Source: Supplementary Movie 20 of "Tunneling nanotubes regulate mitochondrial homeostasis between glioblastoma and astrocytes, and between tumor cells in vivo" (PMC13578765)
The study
The authors ask whether tumour cells form tunneling nanotubes (TNTs, thin membrane bridges containing actin) with each other and with non-tumour cells, and whether mitochondria move between cells. Most work is in cultured glioblastoma cells and astrocytes; for live animals they use a tongue tumour model.

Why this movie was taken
It belongs to the intravital two-photon imaging of tumours in anaesthetised athymic nude mice. A 1:1 mix of human HN12 head and neck carcinoma cells was injected into the tongue: donor cells with mitoGFP (mitochondria, green) and LifeAct-BFP2 (actin, blue), and acceptor cells with mCherry-F-tractin (actin, red). Collagen second-harmonic signal can also be collected in this setup; whether it adds to the blue here is not stated. Left: wider field, scale bar 20 µm. Right: apparently a magnified region of the left view, with a clock from 00:00 to 00:34, read as hours:minutes (18 frames, about 2 min apart). The large rounded blue objects at the edges are not identified.

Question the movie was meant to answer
How do neighbouring tumour cells, and any thin connections between them, behave over time in the living tongue?

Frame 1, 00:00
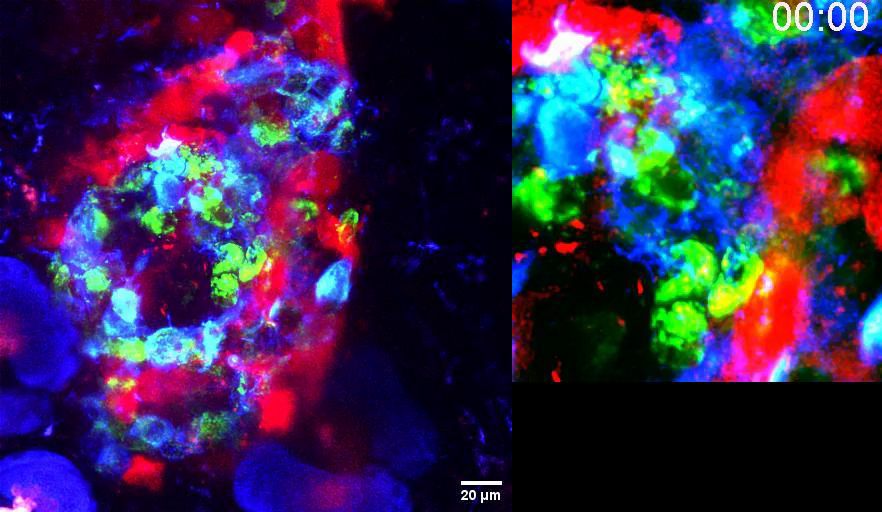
Human HN12 carcinoma cells have grown into a nest in the living mouse tongue, with two labelled populations packed side by side. Donor cells carry mitoGFP in mitochondria and LifeAct-BFP2 on actin filaments; acceptors carry only mCherry-F-tractin on actin. Mitochondria normally supply ATP and are moved within a cell along its cytoskeleton, while cortical actin shapes cell borders and protrusions. In cultured cells, actin-containing nanotubes can bridge neighbours and sometimes carry organelles. The movie asks whether such contacts form, persist or move in tissue; mitoGFP inside an acceptor would suggest transfer.

At the start, donor cells form much of a ring about 100 µm across around a largely unlabelled core, with acceptor-rich masses along its flanks. The core could be a lumen, a necrotic centre or unlabelled tissue, and the small F-tractin-positive bodies in it are probably cell fragments. Mitochondria fill the cytoplasm of several rounded donors, leaving dark areas that are probably nuclei. Donors and acceptors touch closely, and mitoGFP overlaps mCherry at some borders. One wall acceptor also has a mitoGFP-positive spot, about 2–3 µm across, well inside its outline and beside a LifeAct-positive spot. Transferred or engulfed donor material could do this, but so could a donor process lying above or below, so neither overlap is evidence of transfer. No thin bridge can be traced clearly between two cells yet.

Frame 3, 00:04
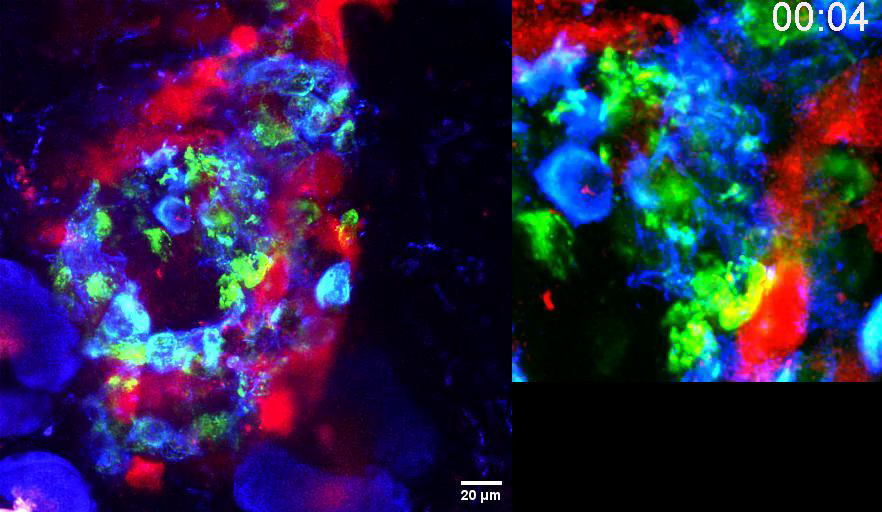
The donor cells lining the upper part of the core shift together by several micrometres toward it, while the flanking acceptors and the lower donors stay nearly in place. One rounded donor now stands out, with LifeAct marking its cortex around a darker interior, probably the nucleus. Nearby, mitoGFP-filled cells lose their sharp outlines. So much change in four minutes is fast for carcinoma cell crawling, so local tissue movement carrying cells through the optical section is more likely than coordinated migration or rapid mitochondrial rearrangement.

Fine LifeAct strands become clearer within the donor mass, and by 00:04 a short, branched actin-rich process reaches from its margin toward the core. These are probably protrusions or cell edges; none can be followed to a second cell. An F-tractin-positive speck overlies the rounded donor at 00:02 and 00:04; it could be an engulfed fragment or debris above it. The mitoGFP-rich donor remains against the same acceptor, so that contact persists, without showing transfer.

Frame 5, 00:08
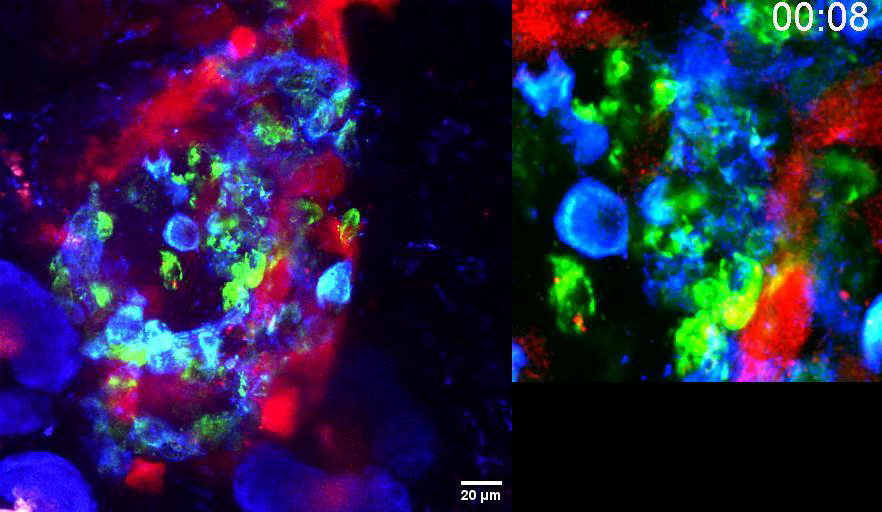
The loosely held donor cells in the core keep moving deeper into it, while the donors and acceptors of the nest wall stay nearly in place. In four minutes the rounded donor travels about 12 µm and the mitoGFP-rich cell beside it about 15 µm, in the same direction. At 3–4 µm per minute both outpace the 1.2 µm per minute reported for breast carcinoma cells crawling along thin fibres in culture (PMC8234170), and neither shows more than a short spike at its edge, so flow or tissue deformation is probably carrying them. By 00:08 the rounded donor separates from the LifeAct-positive body it abutted at 00:06, but a faint LifeAct thread still spans the gap of about 3 µm. It could be a membrane tether drawn out of the old contact, or blurred cell edges above or below.

The F-tractin speck slides to this donor's edge and then disappears, so engulfment now looks less likely than a fragment passing above it. Another F-tractin-positive fragment now overlaps the mitoGFP-rich cell as that cell draws closer, but this shows neither uptake nor transfer. The branched LifeAct process loses its shape by 00:08, through retraction or leaving the optical section. The donor–acceptor contact in the wall persists.

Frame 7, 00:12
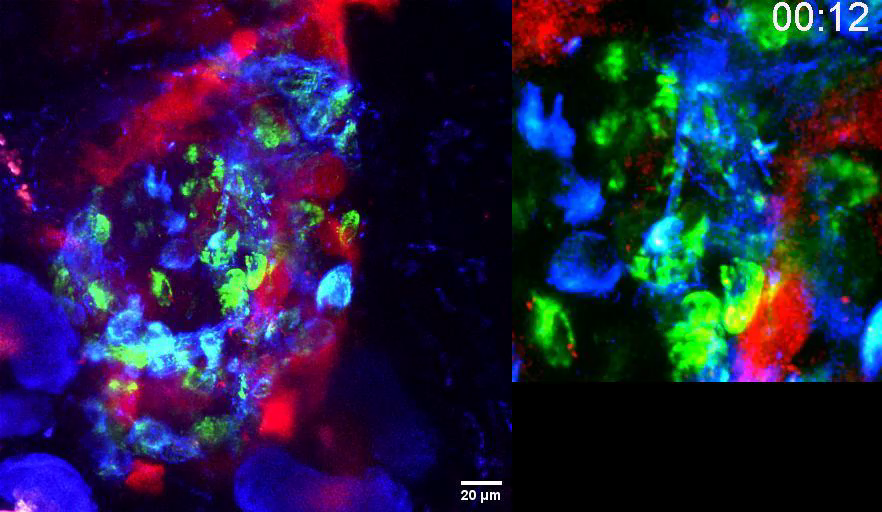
A donor cell is being carried away from the donor mass while staying joined to it by a thin actin-rich strand, the first candidate bridge in this movie. The LifeAct-bright body tapers toward the mass at 00:10. By 00:12 it has rounded up and lies about 8 µm from its 00:08 place, with a straight strand roughly 15–20 µm long behind it. The rounded donor drifts about 11 µm the same way over these four minutes, so the movement that carries the loose cells probably also draws this contact out. This order fits stretching of an existing contact better than outgrowth of a new protrusion; nanotubes are known to form when touching cells separate (PMC13237313). A retraction fibre, a cell edge or a collagen fibre coming into focus could look similar, and membrane continuity is unproven. A finer side branch leaves the strand's upper part, so it may belong to a branched process. Both ends appear to be donor material, and no mitoGFP can be followed along the strand.

Nearby, two other LifeAct-positive bodies are drawn apart until only a faint neck joins them at 00:12. The thread to the rounded donor is gone by 00:10, and that donor dims and loses part of its rim by 00:12 while drifting, probably leaving the optical section. F-tractin specks stay at the margin of the drifting mitoGFP-rich cell, so they may be attached. The donor–acceptor contact in the wall still holds.

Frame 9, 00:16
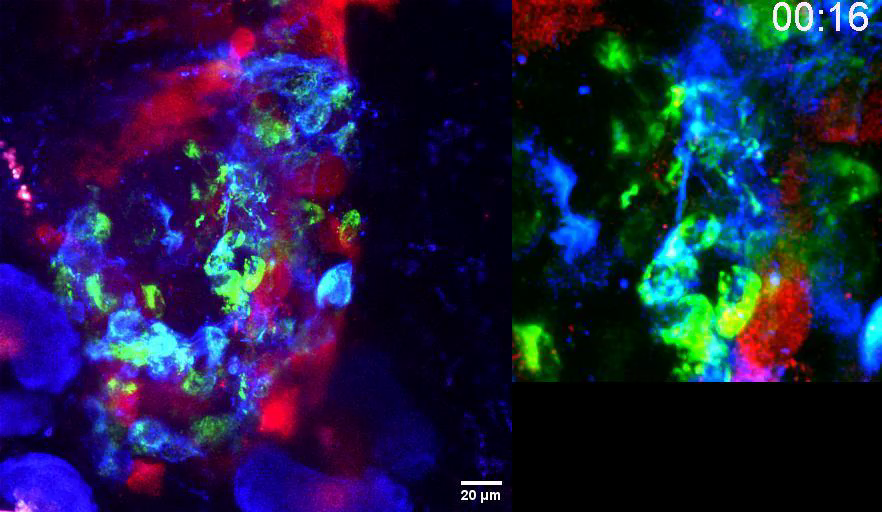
The candidate bridge persists, so the donor mass and the LifeAct-bright body below it remain linked by a straight actin-rich strand for at least four minutes. Its length stays near 15–20 µm while its lower partner moves only slightly, which argues against a passing edge and for a structure anchored or held taut at both ends. By 00:16 the bright body has lengthened along the strand's axis and tapers toward it, as if under tension, although a change of optical section could also reshape it. A retraction fibre or collagen fibre is still possible. The side branch persists too. MitoGFP surrounds the lower end, but no mitochondria can be followed along the strand.

The neck between the two LifeAct-positive bodies is thicker at 00:14 and 00:16, so they may be one constricted cell or a pair in contact. The rounded donor shrinks to a faint crescent and then disappears, consistent with leaving the section. The donor–acceptor contact in the wall persists.

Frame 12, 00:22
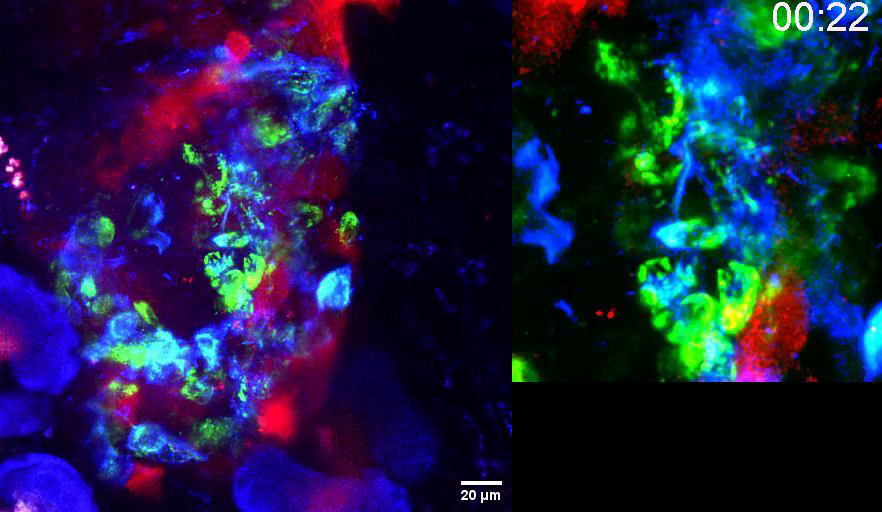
The candidate bridge has now lasted about ten minutes, but its lower partner is changing its contacts. By 00:20 the LifeAct-bright donor material has parted from the donor cluster beneath it and forms a spindle lying across the strand, with mitoGFP toward one end; at 00:22 the gap remains. Its upper edge barely moves, so it is probably losing a contact below, or an overlapping cell has left the section, rather than being hauled along the strand. This weakens my earlier reading of tension, as the body no longer tapers along the strand, which now bows slightly.

The strand, dim at its lower end at 00:18, reaches the spindle at 00:20 and 00:22, and its side branch is still there. A branched protrusion could do this, but so could collagen. A separate fine mitoGFP-positive thread, faint at 00:18 and clearest at 00:20, runs from a small donor body toward the donor mass; it may be a thin process containing mitochondria, again among donors. Across the core, the drifting mitoGFP-rich donor reaches the lower donor wall by about 00:20, having come nearly 40 µm since 00:02, and stops descending there. No mitoGFP is seen moving into an acceptor.

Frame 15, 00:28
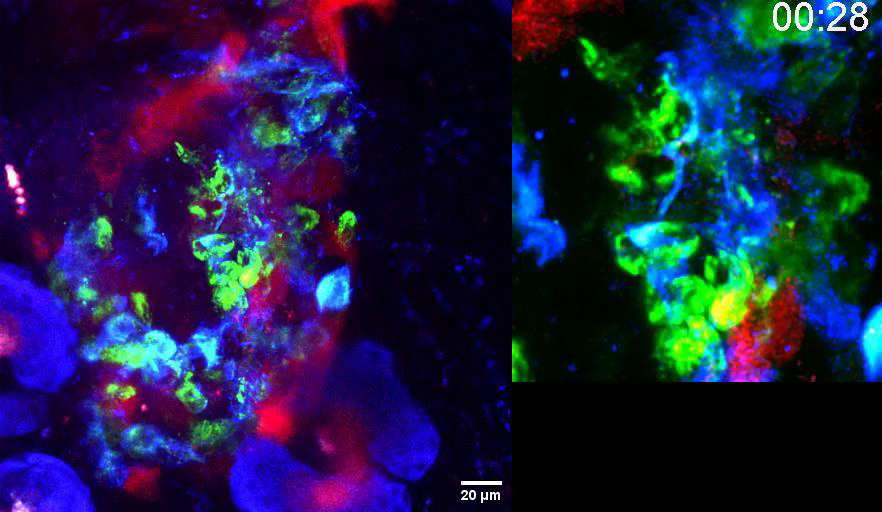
The candidate bridge outlasts the rearrangement of its lower partner and stays in contact with it. From 00:22 to 00:28 the LifeAct-rich end of the spindle-shaped donor body slides about 5 µm toward the core, and the strand's lower part swings 3–4 µm the same way, so the strand bows further while the wall donor hardly shifts. A real attachment would do this, but so would a drift shared by all the loose material here. The strand has lasted about sixteen minutes and still reaches the spindle at 00:28. Its upper end runs into a thicker, curved LifeAct-positive process, so it may be a protrusion from the donor mass resting on the spindle rather than a closed bridge. The side branch is thin at 00:24 and can no longer be followed by 00:28.

The spindle touches the donor cluster again at 00:24 and is continuous with it by 00:26, its mitoGFP merging with theirs. The gap I read as a lost contact was therefore temporary, or an overlapping cell had only left the section.

At the wall, F-tractin signal overlaps more of the mitoGFP-rich donor at 00:28. Unidentified structures at the nest edge brighten in the same frame, suggesting a shift in imaging depth, which could explain the overlap without transfer.

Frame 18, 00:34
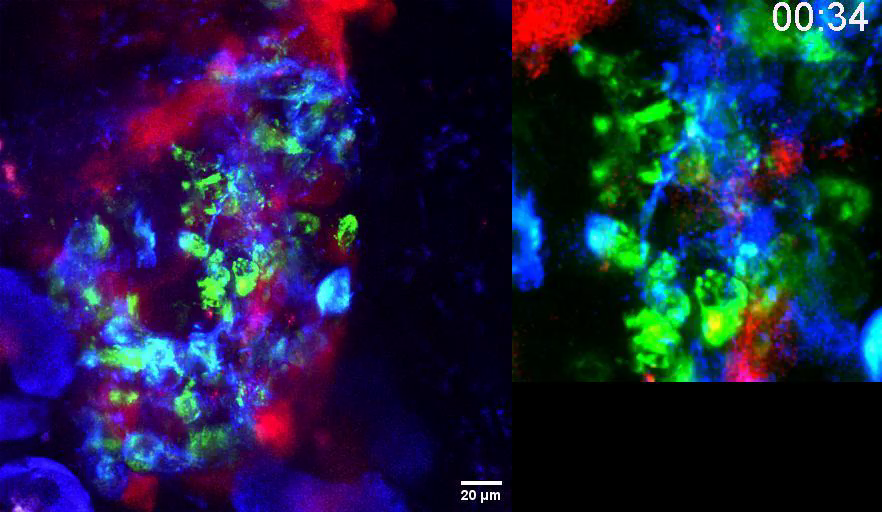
The candidate bridge finally parts from the LifeAct-rich end of its donor partner. That end travels about 6 µm further toward the core by 00:32, and the strand's lower part follows by roughly 5 µm, still touching it. By then the spindle has compacted, with LifeAct concentrated at one end and mitoGFP at the other, and by 00:34 it has largely left the donor cluster below. Its LifeAct-rich end keeps going, but the strand does not follow it, and now meets or passes the mitoGFP-rich end, with a length of roughly 25 µm. Twelve minutes of moving together, from 00:20, favour a physical link over a passing edge. The last separation could be a slipping contact, a strand anchored to the other end, or a protrusion that was only touching. Protrusion growth or more strand entering the section could explain the lengthening. It has lasted about 22 minutes, and no mitochondria can be followed along it.

At the wall, the donor still lies against the acceptor, but F-tractin is fading: signal across the nest has fallen to about half its starting level, while mitoGFP has lost only about a fifth. Red proteins such as mCherry can bleach fast under two-photon light (PMC8775990), so the falling overlap probably reflects bleaching as well as depth, and reports neither transfer nor its absence. The mitoGFP-positive spot inside the wall acceptor's outline is still there. The movie ends with a durable actin-rich link among donors, but no demonstrated nanotube or mitochondrial exchange.

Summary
Human HN12 donor and acceptor carcinoma cells form a mixed nest in the living mouse tongue. Donors carry LifeAct on actin and mitoGFP in mitochondria, and acceptors carry F-tractin on actin. Many donors ring a mostly unlabelled core, possibly a lumen or necrotic space. From 00:02 to about 00:12, loose donors move into the core at up to 3–4 µm per minute while the wall stays nearly in place. This is too fast for ordinary carcinoma crawling, so flow or tissue deformation probably carries them. The rounded donor is gone by 00:16, probably out of the section, but a mitoGFP-rich donor crosses nearly 40 µm and comes to rest against the lower wall by about 00:20.

As this drift draws a donor body from the donor mass, an actin-rich strand 15–20 µm long appears between them at 00:12. It persists to 00:34, bowing and reaching about 25 µm. From 00:20 to 00:32 the body's LifeAct-rich end slides about 13 µm toward the core and the strand's lower part swings with it; by 00:34 they have parted. Meanwhile one mitoGFP-rich donor stays against its acceptor neighbour in the wall. F-tractin fades to about half across the nest, probably by bleaching, so changes in overlap say little.

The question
The movie answers this partly. Neighbouring cells behave differently by location: wall donors and acceptors stay side by side for 34 minutes, while loose core donors shift and regroup within minutes (compare 00:00, 00:08 and 00:16). One thin LifeAct-positive strand lasts about 22 minutes (00:12–00:34), so a thin actin-rich structure can persist in the living tongue. A fainter thread, about 3 µm long, between two other donor bodies at 00:08 is gone by 00:10.

Whether the strand is a nanotube remains open. It touches and moves with the donor body for much of its life, but it has a side branch until about 00:24 and parts from the body's LifeAct-rich end at 00:34, and a protrusion, retraction fibre or collagen could look similar. It appears to link only donors, and no mitochondria can be followed along it. A mitoGFP-positive spot lies inside one wall acceptor's outline from 00:00 to 00:34; it was there from the start and could be overlapping or engulfed donor material, so no transfer is seen to happen.

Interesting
First, the core cells move while the wall holds. The core may be a fluid-filled or necrotic space containing poorly attached cells. I am moderately confident that this motion is passive. Volumetric imaging with an injected dextran and a cell-death dye would test it.

Second, the strand forms as loose donors drift apart and then swings with its lower partner. It may be a contact drawn out by separating cells, or a branched protrusion or matrix fibre sharing the same drift. My confidence in a physical link is moderate, and in an open nanotube low. Separate second-harmonic detection, a membrane label, z-stacks and laser cutting to look for recoil would distinguish these.

Third, the spindle-shaped donor body keeps LifeAct towards one end and mitoGFP towards the other from 00:20 to 00:34, and the LifeAct end leads as it slides into the core at about 1 µm per minute. This could be a polarised cell crawling with its mitochondria behind, or two overlapping cells carried by drift. My confidence is low. Sparse labelling with a nuclear and membrane marker, followed in three dimensions, would show whether it is one cell and whether the polarity predicts its movement.

